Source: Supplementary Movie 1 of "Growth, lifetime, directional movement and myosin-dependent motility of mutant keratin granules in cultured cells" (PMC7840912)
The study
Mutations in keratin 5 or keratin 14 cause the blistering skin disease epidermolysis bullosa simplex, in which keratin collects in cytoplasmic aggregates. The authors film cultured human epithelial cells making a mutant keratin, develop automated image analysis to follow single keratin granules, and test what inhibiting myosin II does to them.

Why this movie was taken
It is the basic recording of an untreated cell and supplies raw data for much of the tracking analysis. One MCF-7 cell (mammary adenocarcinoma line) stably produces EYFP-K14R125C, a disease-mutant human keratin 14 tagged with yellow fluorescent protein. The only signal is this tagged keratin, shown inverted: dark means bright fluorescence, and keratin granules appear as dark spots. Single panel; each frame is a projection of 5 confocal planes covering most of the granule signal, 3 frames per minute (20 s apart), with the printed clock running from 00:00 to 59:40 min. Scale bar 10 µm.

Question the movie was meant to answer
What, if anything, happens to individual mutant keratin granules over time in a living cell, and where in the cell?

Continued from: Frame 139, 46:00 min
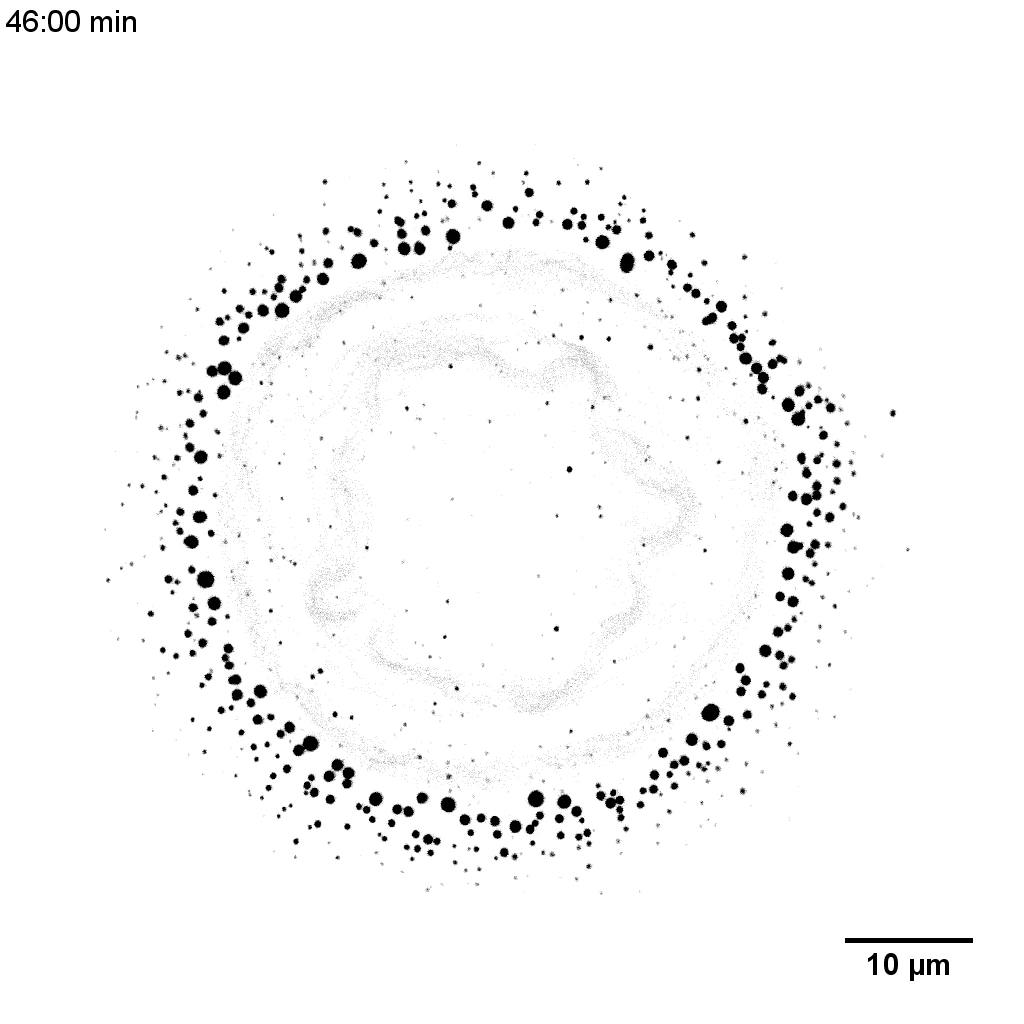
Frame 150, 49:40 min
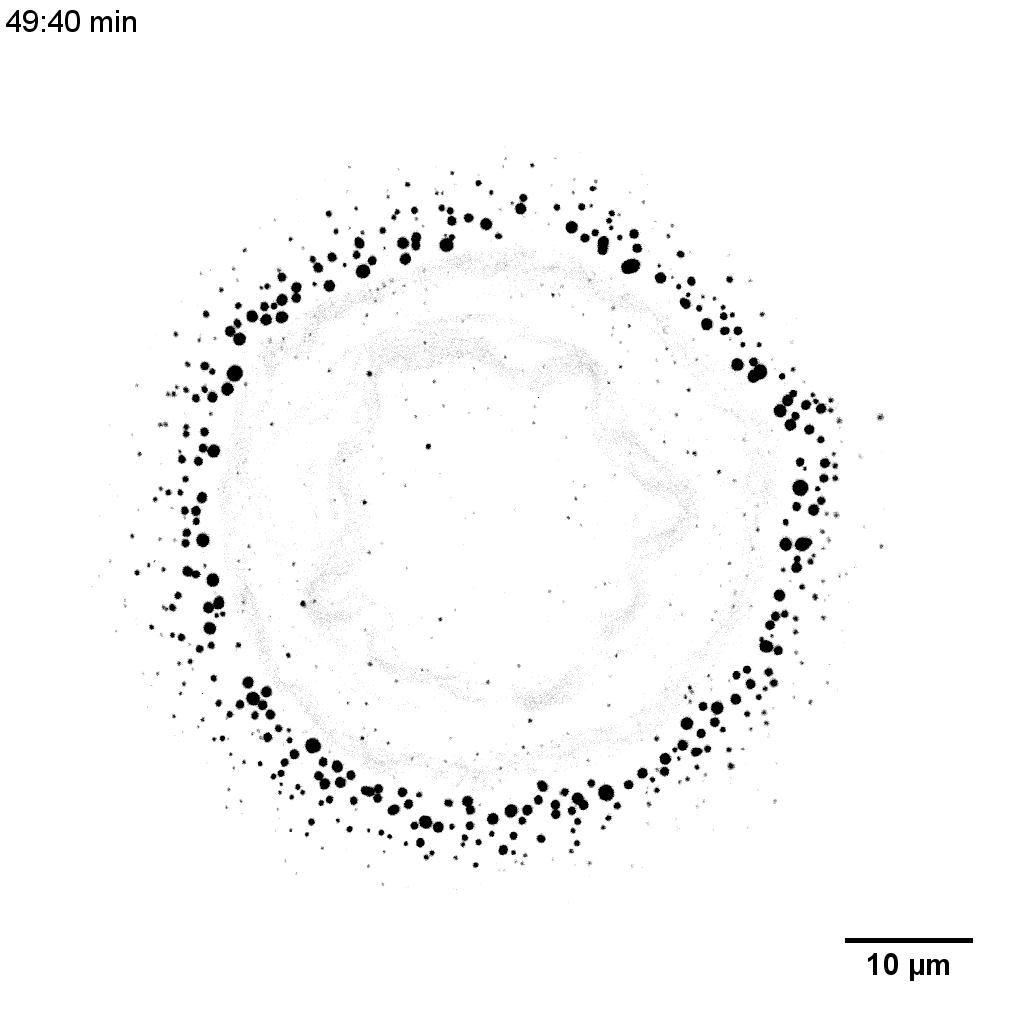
The cell rescues one dissolving granule by fusing it with a late arrival. At the lower left of the ring, a granule about 1.2 µm across shrinks to nearly its neighbour's size by 47:20; the touching pair then merges by about 48:20 and is round by 49:40, again about 1.2 µm wide and little displaced. This strengthens the idea that arrivals refill granules already losing keratin.

Without a partner, large granules simply dwindle. On the lower right, one about 1.4 µm wide halves in width to about 0.7 µm, and the largest at the lower edge drops from 1.3 to about 0.8 µm while moving roughly 1 µm inward. A few micrometres from that one, a cluster coalesces into a large round body, as does another on the upper left flank.

Supply matches loss only on average: just above the rescued granule, a gap several micrometres long widens in the ring, so delivery from the margin is probably uneven from sector to sector.

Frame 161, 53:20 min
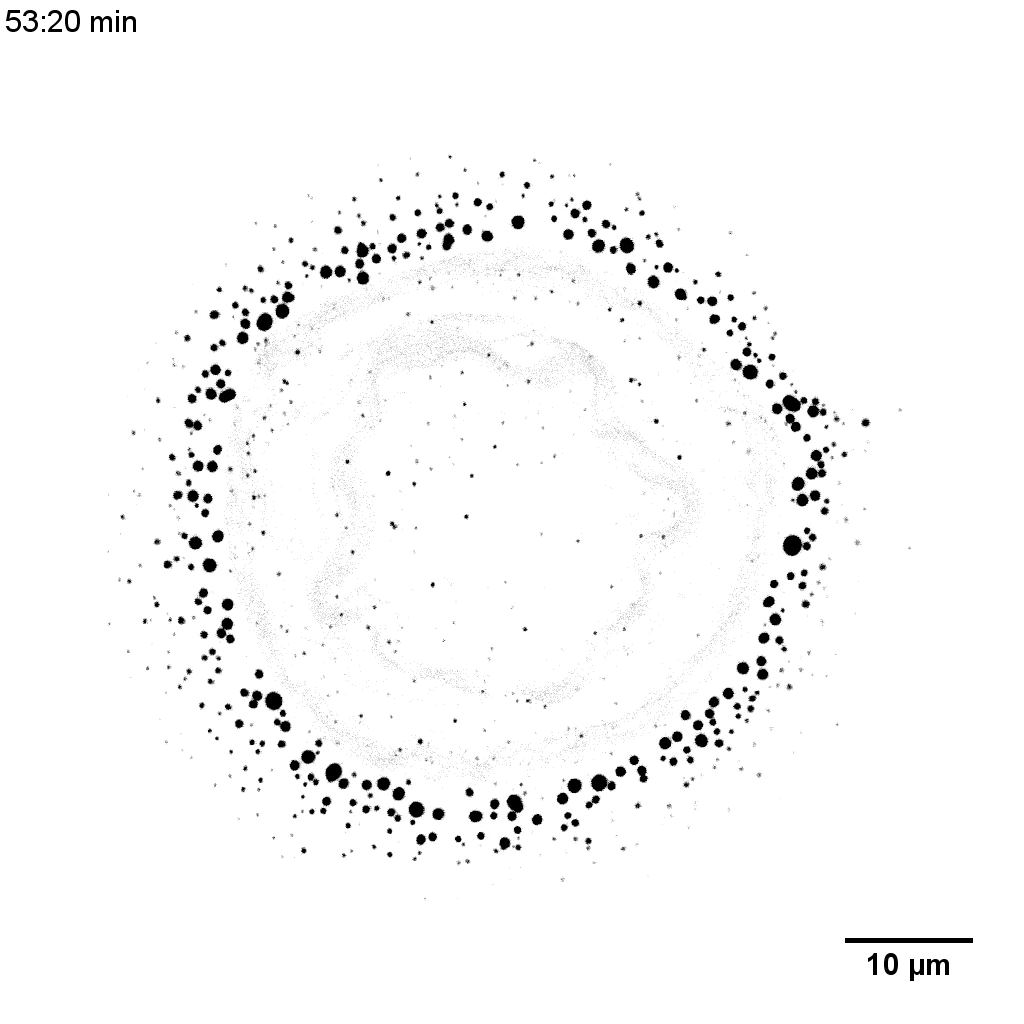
The cell gives its rescued granule only a few extra minutes. The granule refilled by a late arrival at the lower left shrinks almost in place, from about 1.2 µm at 49:40 to about 0.6 µm by 53:20. Added keratin therefore replenishes a dissolving granule without switching off its loss, as expected if disassembly activity persists around it or on its surface.

Outer granules replace it. Just outside, a cluster coalesces by about 52:00 and rounds up into a body about 1.3 µm across. In the next cluster up, another fusion product travels more than 1 µm inward while its inner neighbour shrinks. The gap above has narrowed slightly, so the sparse supply there was probably temporary.

On the right flank, two touching large granules fuse by about 52:00 into one of the biggest bodies so far, about 1.6 µm, while a large granule a few micrometres away shrinks nearly in place. Bleaching would not produce both outcomes; the ring is still turning over after 53 min, although it now lies about 2 µm closer to the cell centre than at the start.

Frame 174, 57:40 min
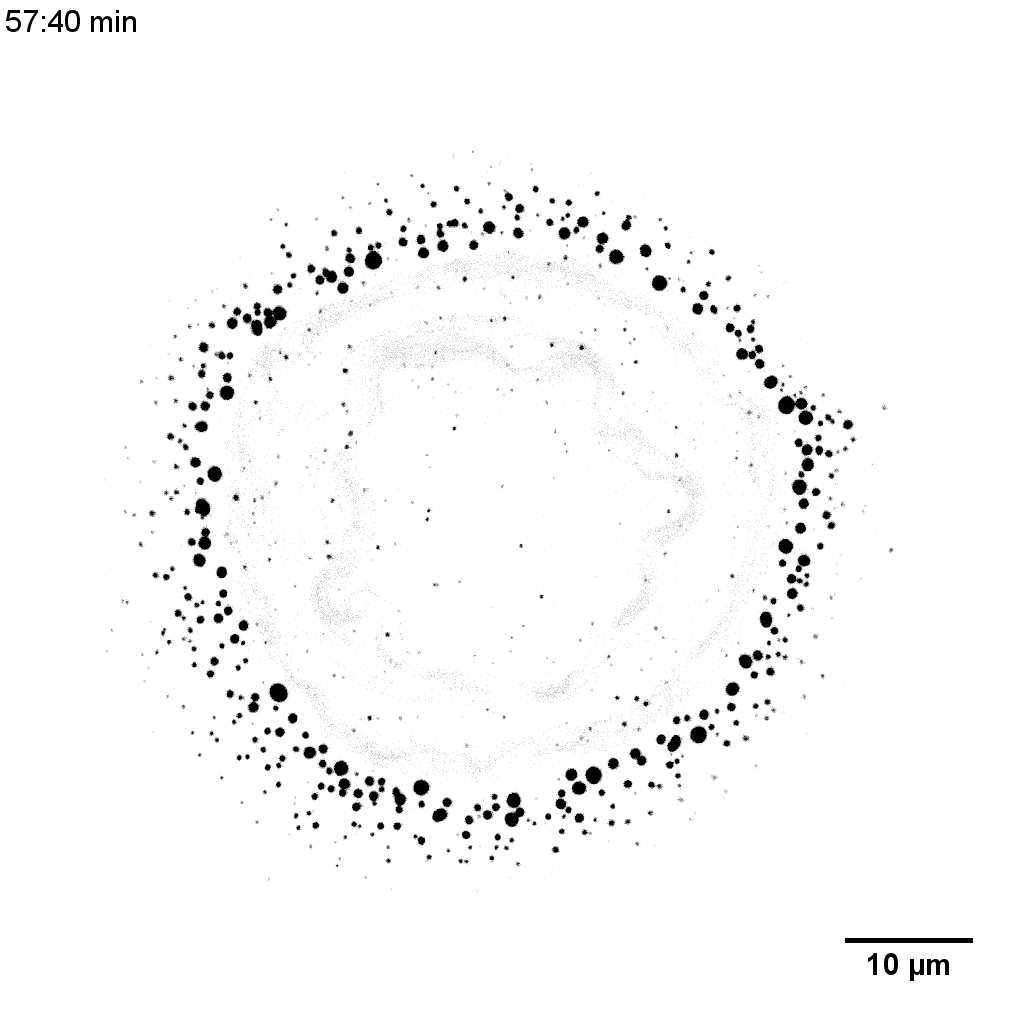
The slowing of granules at the inner side of the ring probably also drives their fusion, because outer ones, arriving at 0.4–0.5 µm per minute, catch up with stalled ones that move at about 0.1. At the lower left, a large granule shrinks slightly until a smaller outer neighbour touches it by about 54:40. The pair is elongated at 56:20 and round by 57:00, and the refilled body is still about 1.4–1.5 µm wide, less than 1 µm from where it began. On the left flank, one pair fuses by 56:20, while the pair just below is still a notched body at 57:40.

Loss continues beside these gains. The 1.6 µm body on the right flank falls to about 1.2 µm with no visible merger, roughly 60% of its volume if spherical, while moving only about 0.5 µm. On the left flank, an inner granule dwindles to a speck by 57:00 and is gone at 57:40. Even the biggest fusion products therefore remain dissolvable, and small granules still populate the margin, so turnover shows no sign of running down after nearly an hour.

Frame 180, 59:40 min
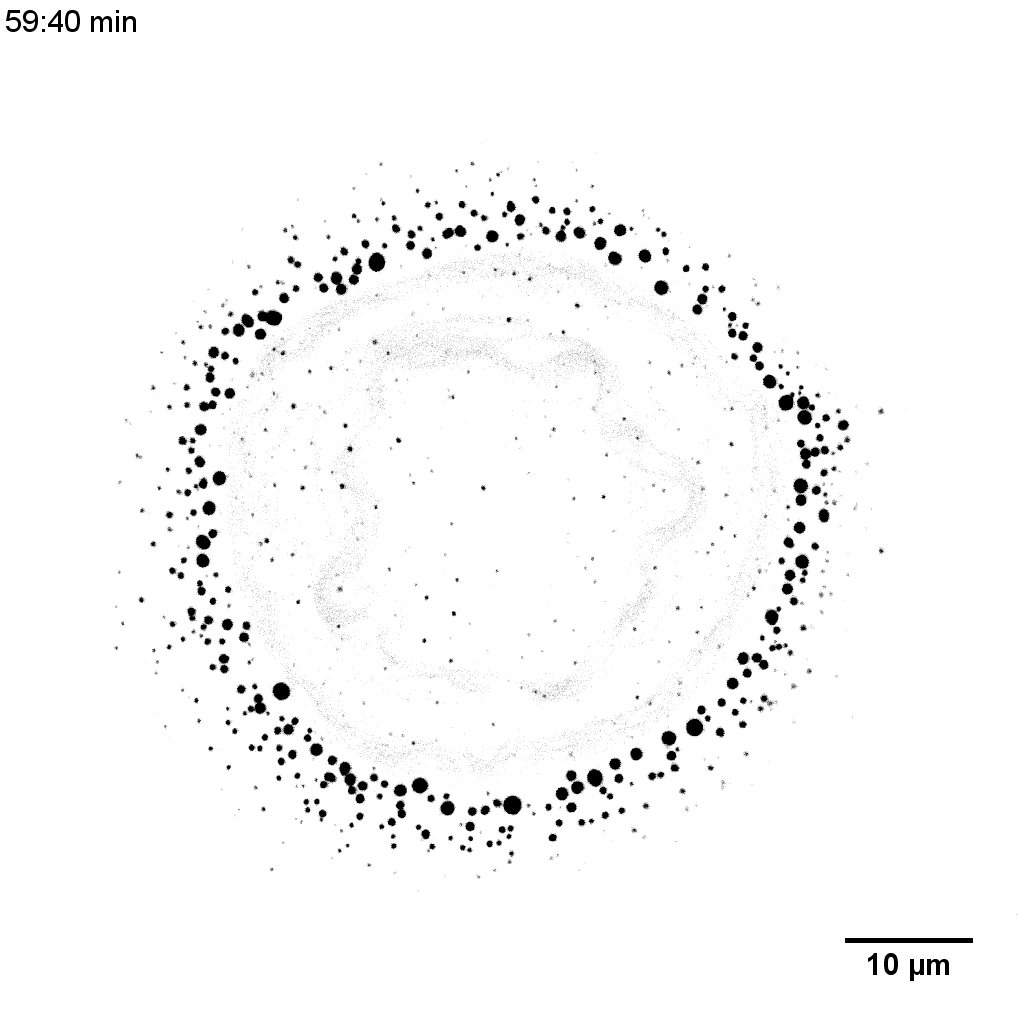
The cell ends the hour still fusing and dissolving mutant keratin, in a ring that persists but has contracted from about 25.5 to 23.3 µm in radius. At the lower edge, an outer granule closes on a slow inner one. The two touch by 58:20, form one elongated body at 58:40, and are nearly round by 59:20, about 1.5 µm across; relaxation in under a minute again suggests a viscous liquid-like material. On the left flank, the notched pair also rounds up.

A few micrometres further up, an inner granule dwindles from about 1.1 to 0.8 µm almost in place, and one on the right flank does likewise. The refilled granule at the lower left barely changes, so loss is still not synchronised. Margin granules meanwhile keep enlarging without visible mergers.

Together, the tracks support growth during inward travel, by enlargement as well as fusion, then slowing and dissolution about where the ring lies. Mutant keratin that builds no visible filament network here therefore remains in turnover. Actin-driven transport and a local keratin-modifying trigger remain inferences, as does reuse of released subunits at the margin.

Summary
The MCF-7 cell keeps mutant K14 in continuous turnover instead of storing it in permanent aggregates. Small granules appear at the margin, move inward at 0.4–0.5 µm per minute and enlarge steadily even without fusing; many also fuse and round up into bodies of 1–1.6 µm. In a circumferential zone they slow to 0.1–0.2 µm per minute, and many shrink and disappear. Early fusion is complete by 01:40, and loss of a large granule by about 04:40; the first three-granule product is gone by about 12:00. One granule goes from fusion to loss between 16:40 and 19:20. Late arrivals sometimes refill shrinking granules, as between 47:20 and 49:40, but that one is half its width by 53:20 and gone by 54:40. Neighbours are not synchronised, so a local trigger is probable. Turnover still runs at 59:40.

Across the hour the ring's mean radius falls from about 25.5 to 23.3 µm, and the outermost granules retreat by about 2 µm. Actin transport, keratin modification and subunit reuse remain inferences from this movie. In the companion LifeAct recording, granules lie just inside an actin-rich rim. In keratinocytes making K14 R125P, cytochalasin D almost stops the inward movement of keratin particles (PMC7177522).

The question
Individual granules appear near the periphery, move toward the cell centre, grow by enlargement and by fusion, then slow, shrink and often vanish at the inner side of the ring, roughly 5–8 µm inside the outermost granules. The movie answers this clearly for transport, growth, fusion and shrinkage: fusion at 00:00–01:40 and 58:20–59:20, inward travel at 43:00–46:00, and loss at 10:20–13:20 and 49:40–54:40. Whole lives can be followed: one granule is first resolved at 04:00, reaches about 1 µm without a visible merger and is lost at about 29:20. For granules tracked from margin to loss with no detected merger, the typical life is about 15 min. The final fate is answered only partly, because soluble keratin is not resolved and departure from the imaged planes cannot be excluded for every loss.

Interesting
1. The ring contracts by about 2 µm, unevenly: nearly 4 µm at the lower edge and 1 µm on part of the right flank. The faint band just inside it moves about 1 µm, while the innermost wavy band hardly shifts, so a focus change across the whole cell is an unlikely sole cause. A retracting edge is more likely, but the edge is unlabelled. I am confident of the shift, not its cause. Test with a membrane marker and full-height stacks.

2. Outside the ring, almost every granule that meets no neighbour still grows; inside it, most such granules shrink. The sign of net assembly therefore changes with radial position, which suggests a spatial switch. I am confident of the pattern, though focus could contribute to the brightening of the faintest granules. Test with photoactivated keratin, to see whether subunits released inside reappear in marginal granules, and with kinase or phosphatase inhibitors.

3. Touching granules relax to spheres in about a minute, suggesting viscous, liquid-like material, and refilled granules resume shrinking. Confidence is moderate, because projection can mimic contact. Test by bleaching half a granule and by measuring fusion time against size.

